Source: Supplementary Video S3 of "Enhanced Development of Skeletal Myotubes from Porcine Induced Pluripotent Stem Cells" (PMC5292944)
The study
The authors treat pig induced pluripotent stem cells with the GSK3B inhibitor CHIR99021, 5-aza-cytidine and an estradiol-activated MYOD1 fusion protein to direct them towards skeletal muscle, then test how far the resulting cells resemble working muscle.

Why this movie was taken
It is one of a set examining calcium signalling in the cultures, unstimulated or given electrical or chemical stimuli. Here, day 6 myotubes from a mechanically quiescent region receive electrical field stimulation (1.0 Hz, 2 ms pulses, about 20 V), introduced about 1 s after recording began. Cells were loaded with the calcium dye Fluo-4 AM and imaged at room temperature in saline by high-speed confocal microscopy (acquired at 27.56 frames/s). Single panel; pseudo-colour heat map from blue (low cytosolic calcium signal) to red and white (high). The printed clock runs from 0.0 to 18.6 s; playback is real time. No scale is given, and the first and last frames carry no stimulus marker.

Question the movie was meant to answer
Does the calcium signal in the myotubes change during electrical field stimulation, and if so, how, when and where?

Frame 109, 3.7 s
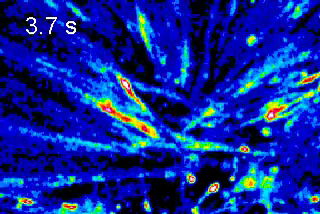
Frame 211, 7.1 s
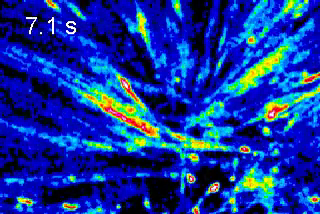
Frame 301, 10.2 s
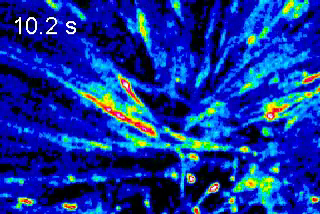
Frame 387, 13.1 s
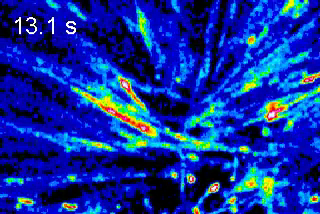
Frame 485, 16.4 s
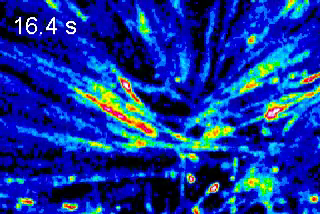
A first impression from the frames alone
Distant myotubes may share a slow strong-weak-strong envelope over the 1 s beats. Seen: the kymograph's upper myotube shows strong pulses about 1 s apart at roughly 4.7-7.8 s, weaker ones at about 9-13.5 s, and strong ones again at about 14.8-17 s. The strip beside the brightest segment is high at about 5-8 s, lower at 10-13 s and climbs again from 14 s. The broad myotube's two elevations fall in the same strong periods. The thin myotube and most rounded cells do not follow this pattern, which argues against a simple laser, focus or display change. Inference: store load or excitability may vary slowly and be weakly coordinated, by residual coupling, a diffusible signal such as ATP, or a common restart of similar refill cycles at pacing onset. With under two cycles, coincidence remains possible.

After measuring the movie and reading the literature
Paced pig muscle cells: shared slow rhythm unproven
During one-per-second electrical pacing, about a quarter of the responding regions brighten, dim and brighten again over 15 seconds, but the rest follow other courses, distant regions do not agree, the beats themselves do not weaken in step, and the field-wide dip is already in the authors' graph.

The mechanism part of this finding cannot be tested here: there is one pacing run, no blocker and under two slow cycles. What can be tested is whether the slow pattern is there and whether it is shared.

Pacing raises calcium in these pig myotubes in two ways: a quick transient at each pulse and a slower change in the level between pulses. I decoded the colour map to an ordered index, removed repeated frames and measured the two separately.

The slow dip is real at all three named places; kymograph myotube, strip and broad myotube sit lower at 9-13.5 s than before or after. Quiet pixels and rounded cells stay flat and drift is at most 0.1 pixel, so laser or focus is not the cause. But it is a change in level, not in beat strength: mean transient size over 39 paced regions is constant, with 3 showing the proposed pattern and 3 its inverse.

Sharing is not supported. Only 30 of 120 responding regions dip and recover. In paced regions the pulse-locked signal stays correlated near 0.7 beyond 200 pixels, so the test can see a field-wide signal, while the slow part falls from about 0.4 nearby to slightly below zero. The kymograph myotube and strip lie on one continuous line and are probably one fibre or bundle. The truly distant pair, strip and broad myotube, correlates at 0.26, within chance; after 15 s one falls while the other stays high.

Some measurements point the other way. Dip-and-recover regions outnumber inverse ones 30 to 7, slow courses agree under 50 pixels, and three neighbouring structures turn up together at 13-14.5 s. A similar start at pacing onset, pieces of one fibre counted separately, or local contact could each give this; the movie cannot decide.

My inference is that local slow courses, started together by pacing, add up to an apparent common envelope. Three areas covering 11.6% of the field hold 53% of the fall and 70% of the recovery. The broad myotube's first rise comes between two pulses, near-simultaneous along its length, which suggests its own activity, though a delayed response is possible.

The source paper's Fig. 5b already plots the field-wide dip and recovery without comment; Supplementary Fig. 8 concerns acetylcholine only. In light-paced C2C12 myotubes, 1 Hz transients also keep their size and neighbours of an excited cell stay silent. What is left as new is modest: resolved by region, the envelope is local.

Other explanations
1. Weak local coordination (contact, gap junctions, ATP): about 13%. For: slow correlation .37-.41 under 50 px among paced regions, joint turn at 13-14.5 s near the convergence point. Against: gone by 100-150 px, opposite courses in upper-right cells; near pieces may belong to one fibre or share optical spill. Mechanism untested.
2. Common restart of similar refill cycles at pacing onset: about 10%. For: levels rise within two to three pulses; 30 to 7 excess of dip-and-recover over inverse. Against: differing second phases (falling after 15.2 s versus high at 18 s); 36 of 120 flat, 19 of 120 fall late.
3. Laser, focus, motion or display artefact: about 2%. Against: flat quiet pixels and rounded cells, drift at most 0.1 px, opposite-going cells. Colour compression changes sizes, not directions.
Independently of these, the kymograph myotube and the strip are probably one fibre or bundle, which would explain the strongest pair correlation.

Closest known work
Nearest: PMC5292944 (opened; source), Fig. 5b shows the same field-wide envelope. Left over as new: only the resolution into regions, showing that the envelope comes largely from a few areas and is not shared at distance. Fig. 5a and the text describe asynchronous oscillations in spontaneously active cultures.
PMC5593883 (opened, passages): light-excited C2C12 myotubes; 1 Hz transients keep similar amplitude and exciting one myotube has no effect on adjacent cells. Same: flat beat amplitude. Differs: single-cell light stimulation, mouse line, no slow-envelope analysis.
PMC3534077 (opened, passages): C2C12 at 1 Hz, calcium synchronised with pulses, mean fluorescence about doubled, five points recorded. Differs: no comparison of slow parts between cells in the passages read.
PMC4827232 (opened, passages): slow calcium transients 60-100 s after depolarisation through ATP and IP3. Same: fast plus slow signals and the ATP route suggested. Differs: much slower; route not tested here.
PMC7712960 (opened, passages): human iPSC myotubes contract with stimulation; no calcium envelope in the passages read.

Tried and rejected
Display or focus change: rejected by flat quiet pixels and rounded cells and at most 0.1 px drift. Shared beat-strength envelope: not found, 3 of 39 for and 3 of 39 inverse. Field-wide slow coordination: not found, though the same distance test finds the pulse-locked signal across the field. Low signal as the reason for no agreement: rejected, high-signal regions give the same fall, .37-.41 to -.04 to -.11. The joint surrogate test on the three preselected sites gave P=.014 in favour of sharing; I give it little weight because the sites were picked for looking alike, two lie on one line, and there are 14 points. My earlier wording that sister movies show cells wholly on their own schedules was too strong: the spontaneous movie keeps r=.25 beyond 200 px. A first superpixel script failed and was replaced.

